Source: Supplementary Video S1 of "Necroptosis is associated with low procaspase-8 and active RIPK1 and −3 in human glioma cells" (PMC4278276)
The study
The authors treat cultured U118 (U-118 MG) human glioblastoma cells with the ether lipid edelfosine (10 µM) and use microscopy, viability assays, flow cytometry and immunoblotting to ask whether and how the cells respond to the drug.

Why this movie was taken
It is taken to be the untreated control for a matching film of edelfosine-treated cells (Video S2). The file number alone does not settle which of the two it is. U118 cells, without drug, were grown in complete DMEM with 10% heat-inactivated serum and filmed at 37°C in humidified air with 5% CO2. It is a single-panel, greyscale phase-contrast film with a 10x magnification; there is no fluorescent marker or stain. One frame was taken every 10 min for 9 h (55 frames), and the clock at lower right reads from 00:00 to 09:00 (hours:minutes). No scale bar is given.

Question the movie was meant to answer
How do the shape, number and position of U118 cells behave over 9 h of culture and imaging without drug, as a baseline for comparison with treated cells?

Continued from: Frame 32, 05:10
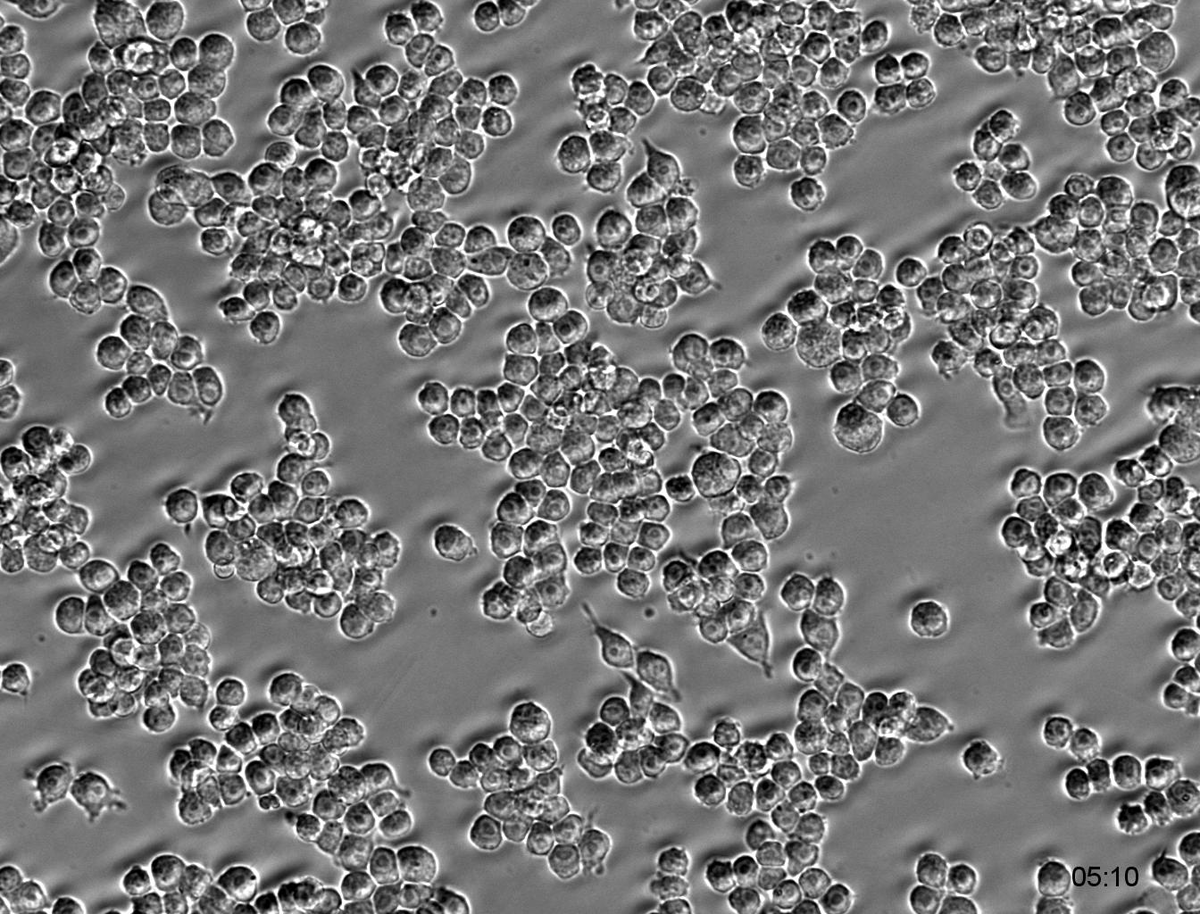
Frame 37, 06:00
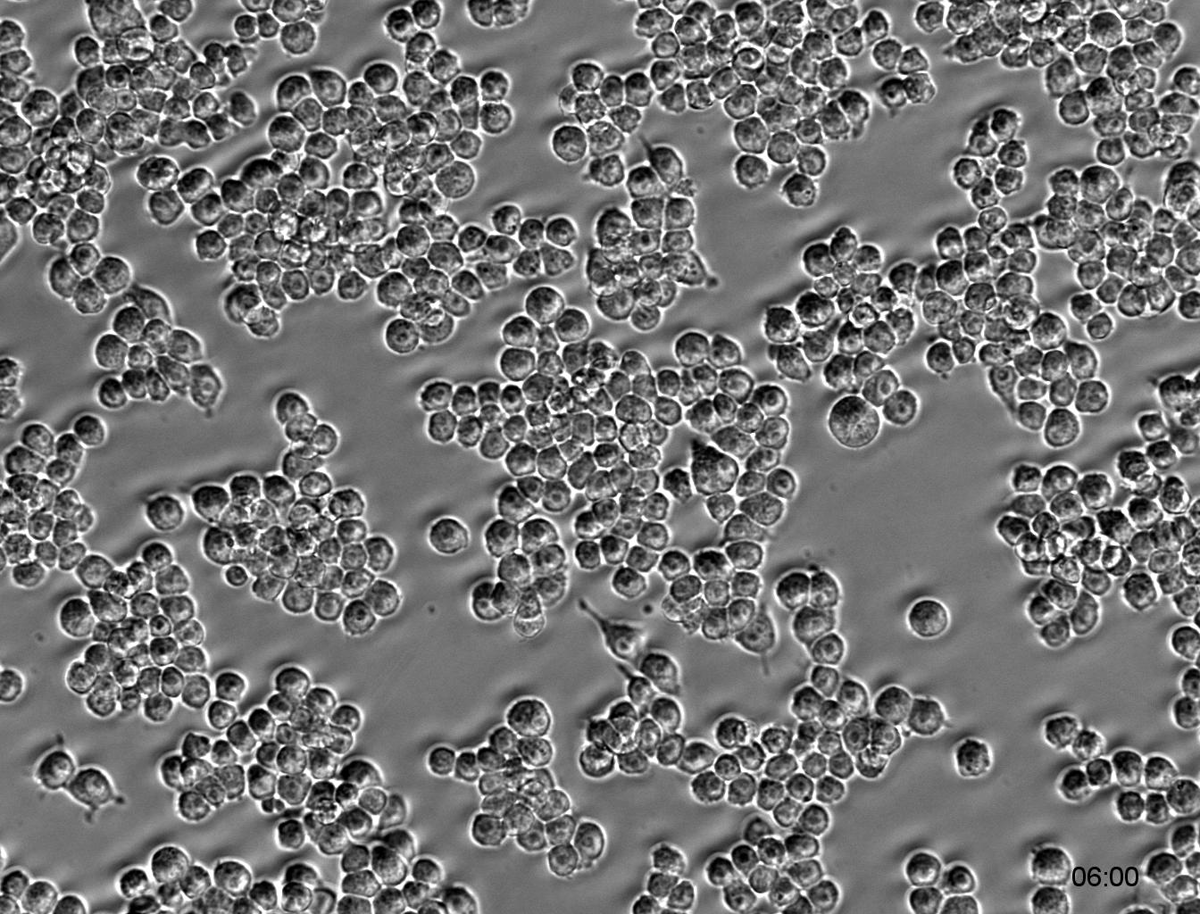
The protrusion from the right-hand clumps proves to be an advancing cell that cannot hold its ground. By 05:20 a flattened cell with a visible nucleus occupies it; it stretches into a long-tailed spindle by 05:30, then shortens and tapers against its neighbours by 06:00. Its adhesions probably yielded to actomyosin tension. Other processes shorten too, on the central spindle cells and the lower-left pair, while the lone central cell rounds smoothly. The lone cell left of centre stays close to its neighbour.

A refractile cell lying on top of the clump below the upper-right group shifts toward that group at 05:30, drops into the gap by 05:40 and links the two by 06:00 as an ordinary round cell. So at least this bright body was a living cell riding on others, and cells on top can crawl to open a new contact.

A large granular cell on the left of the right-hand clumps gives way to smaller cells at 05:50, probably by division; in the upper left a dumbbell-shaped cell at 05:40 does the same. The very large cell below stays whole, so size alone does not signal imminent division. The largest central cell becomes pointed, for reasons unclear. I see no clear death.

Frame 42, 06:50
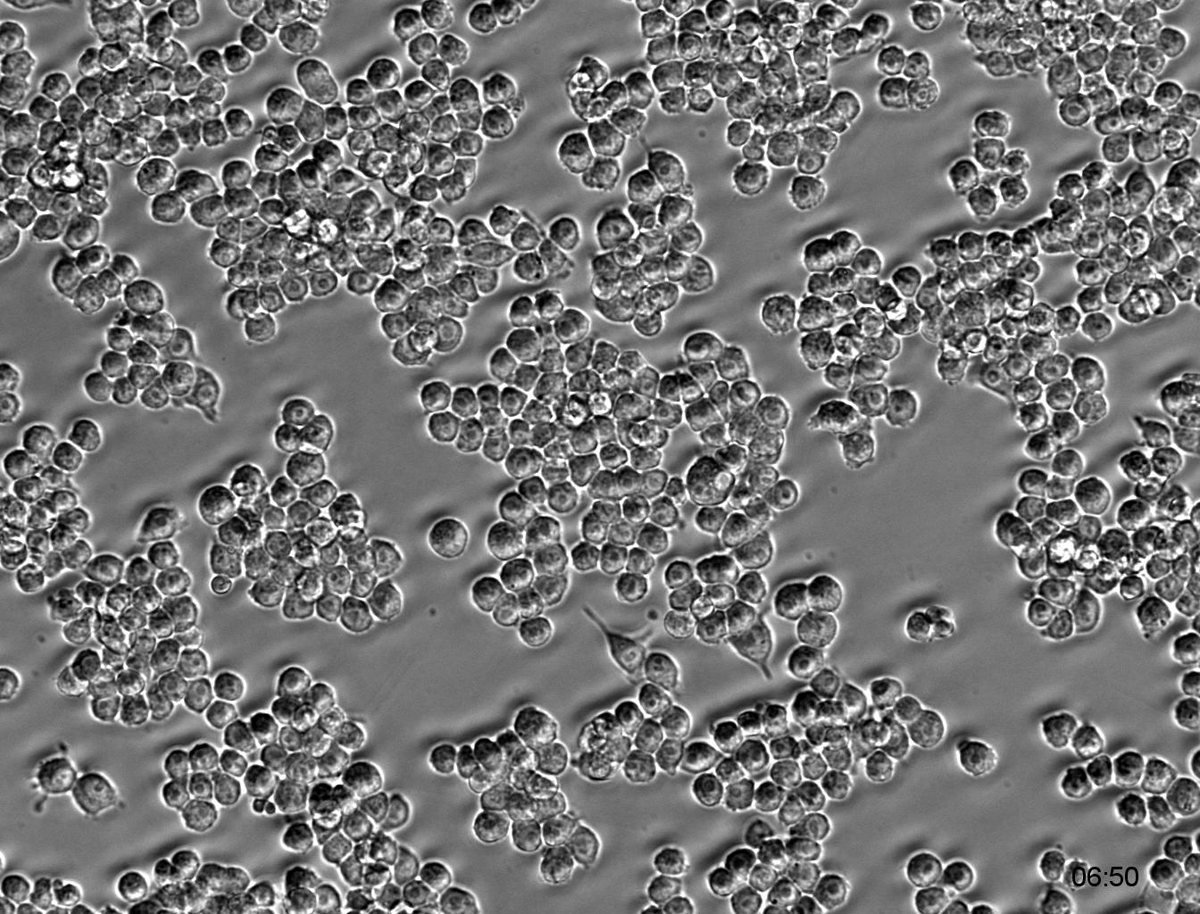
The population is still multiplying, and one very large cell appears to divide into three. Beneath the upper right-hand clump it is round until 06:10, bulges into three lobes at 06:20 and is replaced by three separate bodies at 06:30, best read as a tripolar division. A polyploid cell with extra spindle poles would do this, and in other cancer cells polyploidy promotes multipolar division (PMC6721694), but neither chromosomes nor spindle are visible here. Its products are irregular by 06:40 and 06:50, through blebbing or early death.

At the bottom of the right-hand clumps, a large round cell lengthens by 06:40 and becomes smaller cells by 06:50, as expected of anaphase elongation and cytokinesis. These cells help close the gap to the clump below, so growth as well as crawling joins clumps. The isolated round cell at centre-right stays whole until 06:30, becomes two at 06:40, then a compact group of apparently three or more small bodies. A large bleb, multipolar division or fragmentation could explain this.

The largest central cell is round again, so its pointed shape was reversible. The upper-right group separates from the clump below by 06:10, so that link lasted only about half an hour.

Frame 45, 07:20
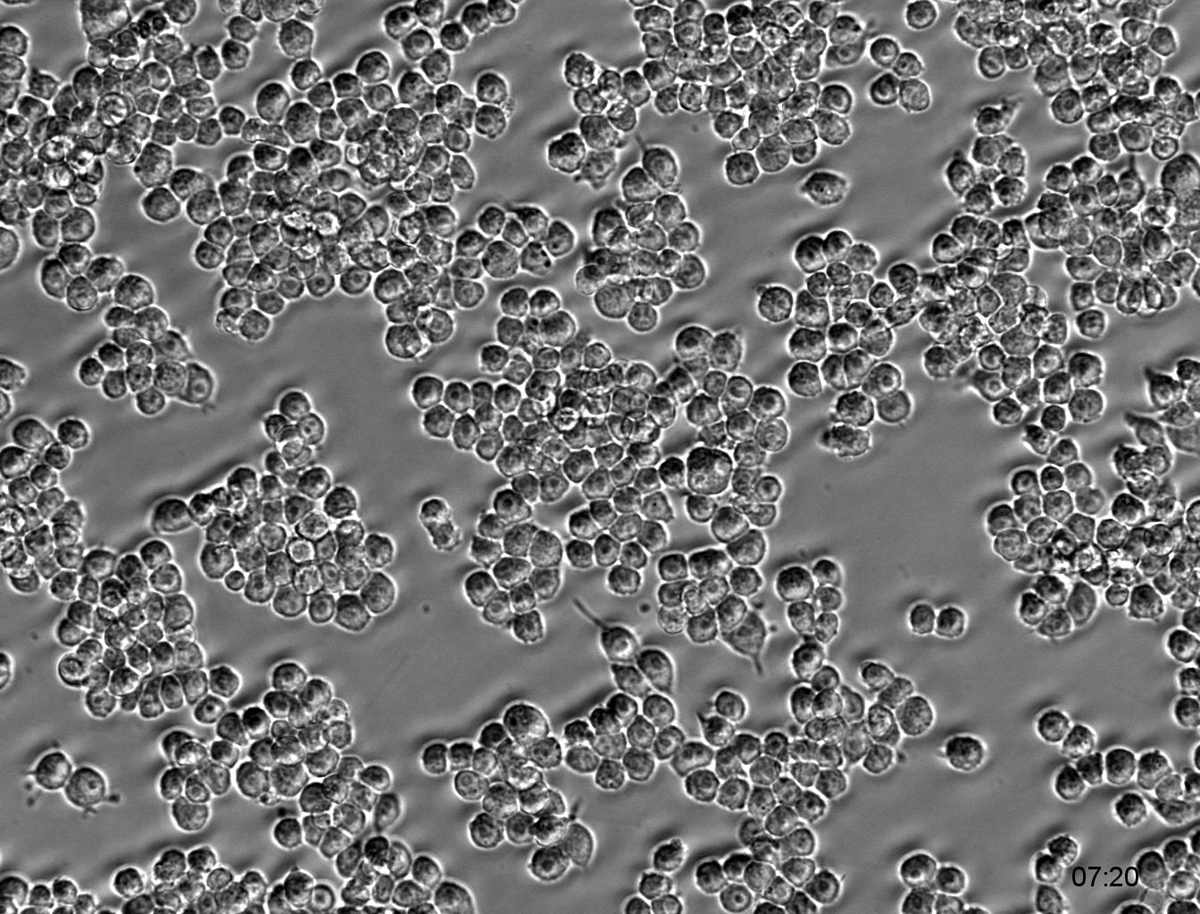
The population is still dividing, and one supposedly abnormal division now looks normal. The compact group at centre-right, which I read at 06:50 as possible multipolar division or fragmentation, resolves into two smooth, round cells by 07:10. Blebbing as the cortex contracted and relaxed around cytokinesis probably mimicked extra bodies. By contrast, only two of the three products of the very large cell can be told apart from 07:00, so two may have fused again after incomplete cytokinesis, or may lie stacked; both remaining bodies keep rough outlines.

The isolated large cell just left of the central clump becomes two by 07:00, and the pair then turns irregular and granular. The same blebbing could explain this, but early death remains possible. In the small group right of the central spindle cells, one large cell gives way to two smaller ones by 07:10 and another by 07:20, so nearby cells divide at different moments. The largest central cell stays whole.

Attachments remain exchangeable: at the upper centre, a cell leaves its clump's lower edge and ends isolated with short pointed processes. At left, the cell between two clumps releases the lower one and joins the right-hand one. The spindle cell loses one of its two processes.

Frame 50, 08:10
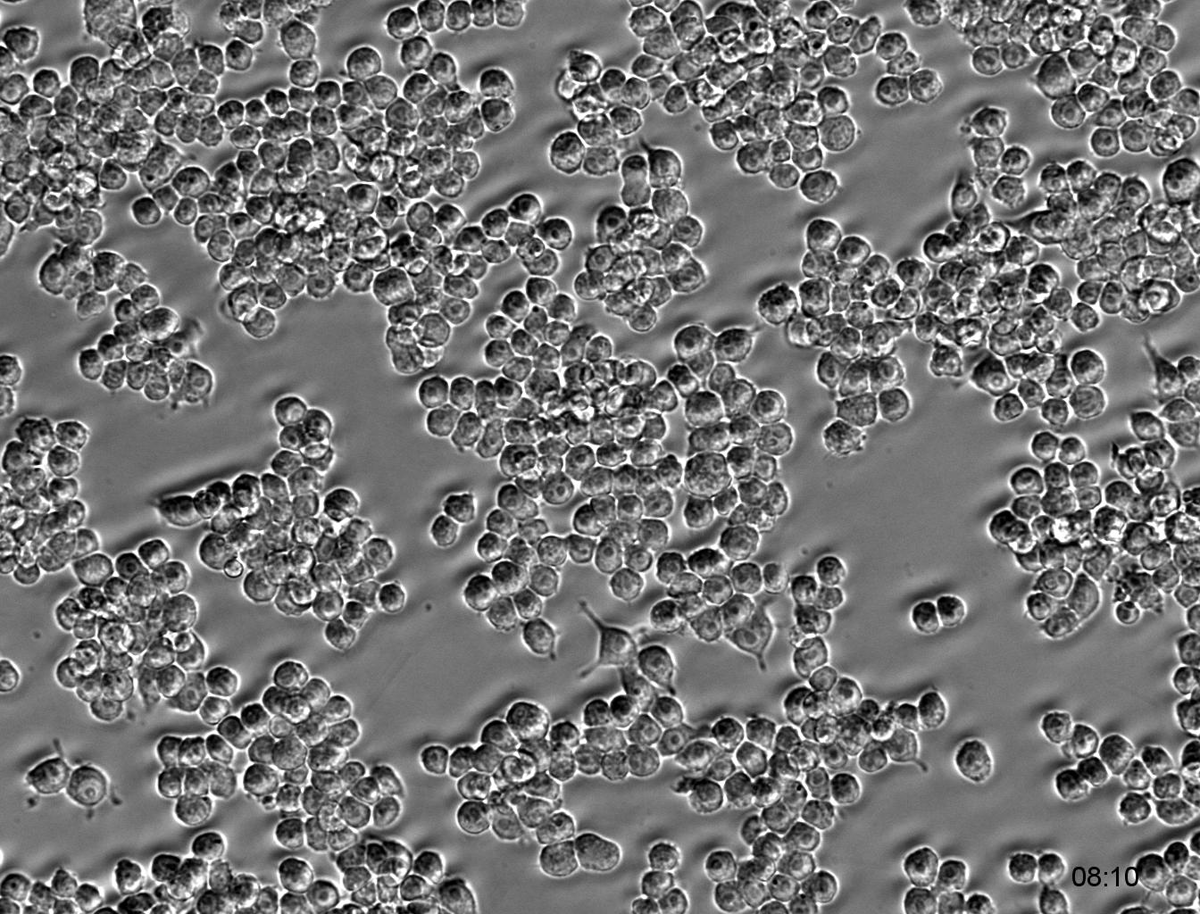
Some cells now spread while others round up, so adhesion still varies from cell to cell. The upper central spindle cell flattens and adds processes, becoming star-shaped by 08:00 and holding that form at 08:10. New actin-driven protrusions with adhesions at several points probably replace its single-axis pull. At left, a round clump-edge cell tapers by 07:40 and stays tapered, and a flattened, tailed cell appears at the lower centre-right. Conversely, the tapered cell at bottom centre is round by 07:30 and begins to stretch at 08:10, so mitotic entry is now likelier than loosened grip.

The granular pair left of the central clump becomes two smooth cells by 07:50, which weakens my early-death reading and supports transient blebbing around division. The large cell in the small group right of the spindle cells gives way to smaller ones at 08:10, probably by cytokinesis.

A tapered cell reconnects the upper-right group to the clump below. The lower product of the three-way division, beneath the centre-right clump, alternates between irregular and round; blebbing fits, but its fate is open. In the lower right clump, small bead-like vesicles gather beside a bumpy cell from 07:30, and by 08:10 that cell has lost its smooth outline and turned dark and granular, a possible death.

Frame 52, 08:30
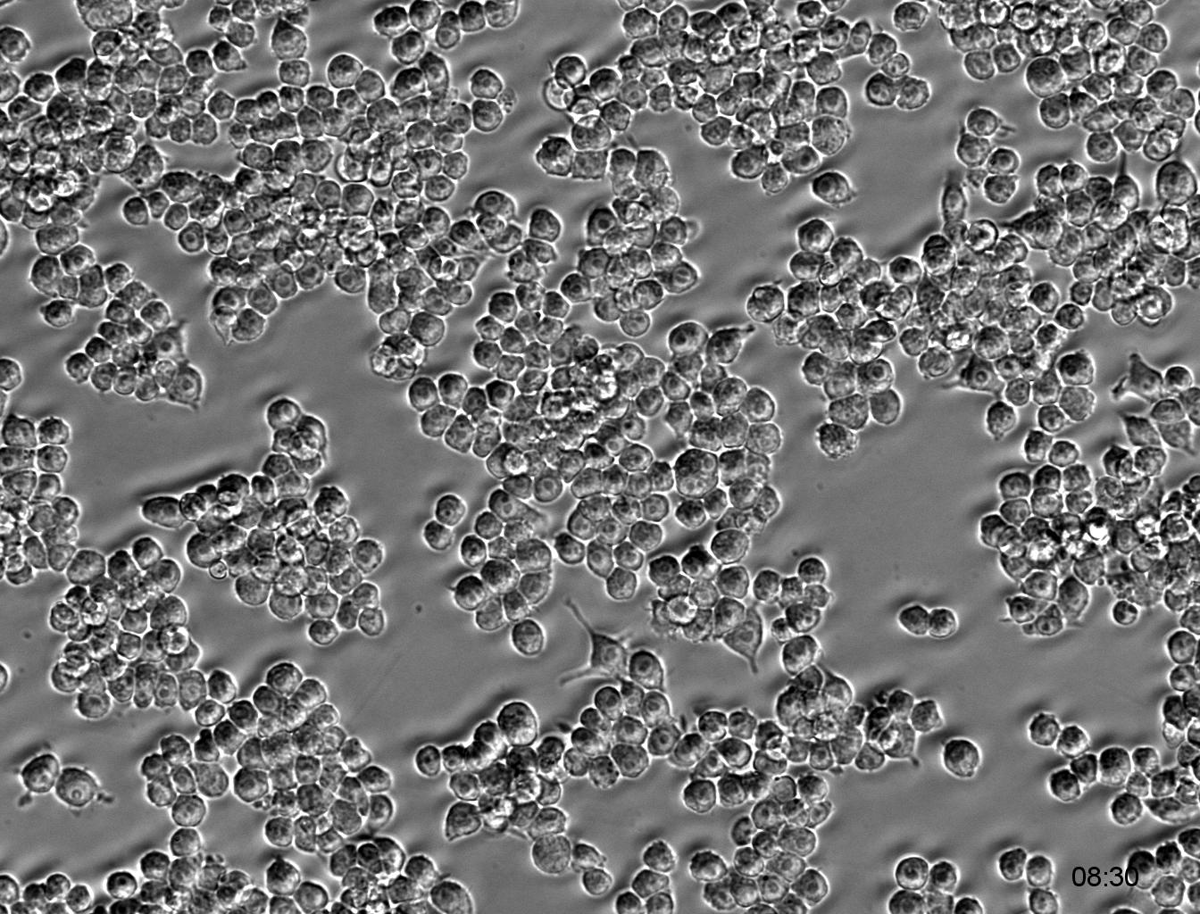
The culture is still dividing, and several clump-edge cells have now flattened. At bottom centre, the larger cell of an adjoining pair gives way to two much smaller cells by 08:20, which then shift around beside their intact neighbour. Cytokinesis explains this best.

At the right edge, a cell with a long upward process turns into a broad, angular body, and cells below it become pointed. Under the right-hand clumps, a cell that was compact at 08:10 flattens and extends processes onto bare substrate, probably by forming new adhesions. The star-shaped cell keeps its processes, showing that multipoint attachment can persist.

Spreading is not general: the tapered cell at the tip of the left-centre clump rounds up, and the lower-left pair shortens its processes. One cell separates from the upper central clump.

The cell beneath the centre-right clump stays bumpy and undivided. The dark, granular body in the lower right clump does not regain an outline in these 20 min and keeps vesicle-like beads around it, so it is probably fragmenting, although overlap obscures it.

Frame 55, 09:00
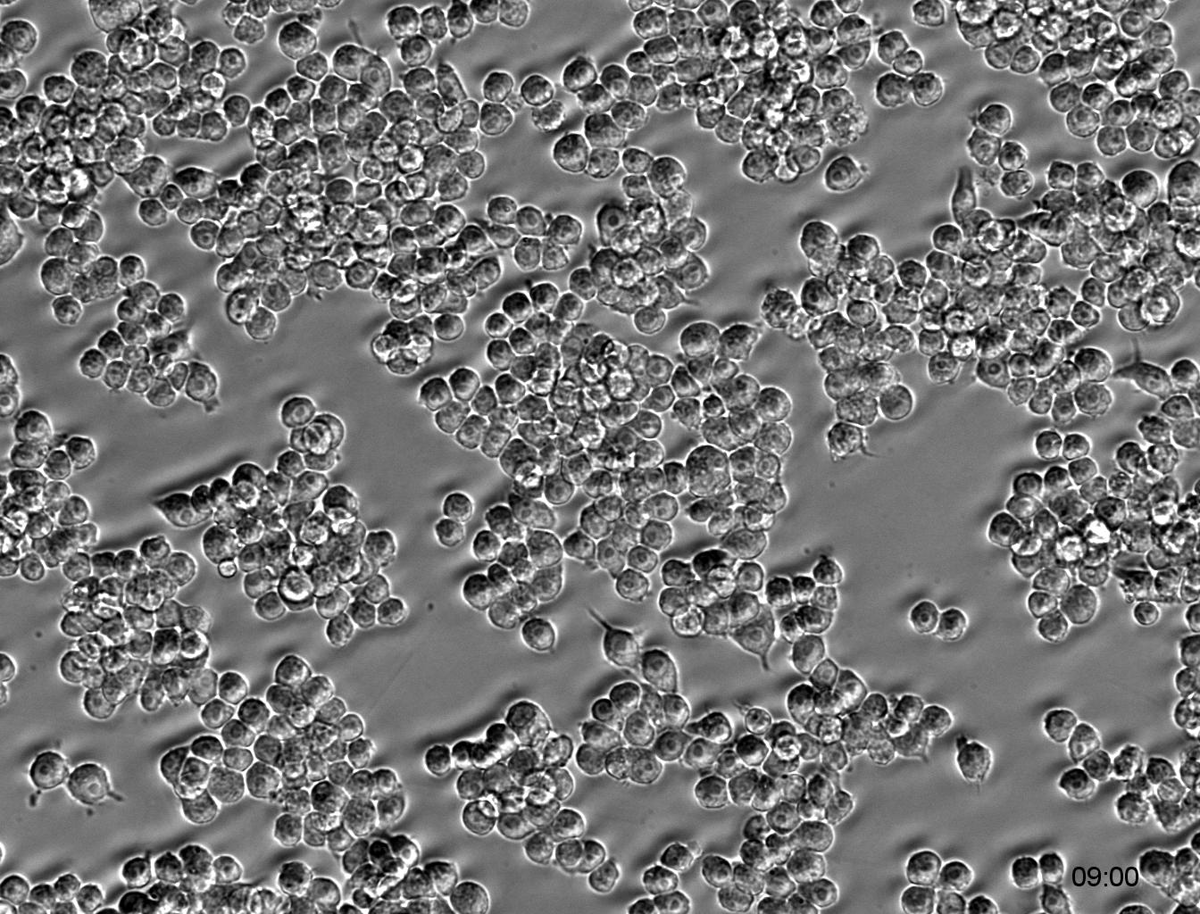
The culture ends the 9 h still dividing and still mostly rounded. At bottom centre, the large neighbour of the recently divided cell stays whole until 08:50 and is two smaller cells at 09:00, best explained by cytokinesis. In the final 10 min, cells bridge the gap between the upper-left and upper-centre clumps.

Protrusions still turn over. The star-shaped cell ends with a rounder body and a single process, so its multipoint attachment was less durable than I suggested. The cell under the right-hand clumps loses its spread shape. Conversely, the left-centre tip cell tapers again, and the lone round cell at lower right extends a short process. The bumpy cell beneath the centre-right clump grows pointed processes without dividing, making early death less likely.

The granular body in the lower right clump still has no outline 50 min after losing it, whereas blebbing daughters elsewhere became smooth again in about 10 to 50 min. It is probably one death; crowded centres could hide others. The baseline is therefore proliferation with weak, reversible adhesion and rare loss, and rounding alone would be a poor sign of drug damage.

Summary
U118 cells here hold to one another more firmly than to the dish. Weak, reversible attachment, probably actin protrusion opposed by actomyosin contraction, leaves most of them round. At 00:00 they form compact clumps and chains, with few tapered or spindle-shaped cells. Processes extend and withdraw within 10–30 min: a link in the upper right forms by 02:20 and fails by 02:30, and a cell advancing from the right-hand clumps stretches at 05:30 and shortens by 06:00. Division runs throughout. Large round cells give way to smaller ones from the first 10 min to 09:00, most clearly in the upper-right trio (02:30, 04:10 and 05:10) and in two isolated cells (06:40 and 07:00). Some daughters look granular, then smooth again, probably through transient blebbing around cytokinesis. One very large cell splits into three bodies at 06:30. Daughters and short-range crawling enlarge the clumps and bridge gaps, so those in the upper left are nearly continuous by 09:00. Some contacts between clumps separate again.

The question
Shape is mostly round throughout, with individual cells tapering and rounding reversibly (00:00 against 09:00). Number rises: a rough automated count of cell bodies grows by about a third to two-fifths in 9 h, and the area covered by cells goes from about 56% to 69% of the field. Stacked cells make the count approximate, but the divisions seen by eye agree. Position is largely conserved: isolated cells shift by less than about a third of a cell diameter after correction for shared drift, while clumps expand and join locally. One cell in the lower right clump probably dies after 08:10; stacked cells could hide others. The edelfosine film (Video S2) starts with similar rounded clumps, but there most processes are gone by about 02:00, cells break down into granular remnants from about 01:30, and by about 07:00 the same count has roughly halved. The drug's mark is therefore loss of protrusions and cell breakdown, not rounding alone.

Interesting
1. Weak spreading lasts 9 h, although cultured U118 cells are usually more elongated. The treated film looks much the same at 00:00, so this belongs to the culture rather than to one dish. Recent plating, limited matrix adhesion or a different cell identity could explain it. The pattern is certain, the cause unknown. STR profiling, a later time point and plating on fibronectin or laminin would separate these.

2. Very large cells behave differently. The largest central cell stays undivided to 09:00, one at the left of the right-hand clumps gives way to smaller cells at 05:50, and one beneath the upper right-hand clump bulges into three lobes at 06:20 and three bodies at 06:30, of which two can be told apart from 07:00. They may be polyploid, and polyploidy promotes multipolar division in other cancer cells (PMC6721694). Confidence is moderate for the three-way division and low for refusion. A live DNA stain with a centrosome or cell-cycle reporter, followed for 48 h, would test this.

3. Refractile bodies recur in crowded clump centres and often give way to ordinary cells; one lies on a clump at 05:10–05:30 and becomes an ordinary linking cell by 06:00. Division in weakly spreading clumps may push cells into a second layer. Confidence is moderate, because overlap and death look alike here. Confocal stacks with a membrane label and a viability dye would distinguish them, and matter for scoring drug-induced death.

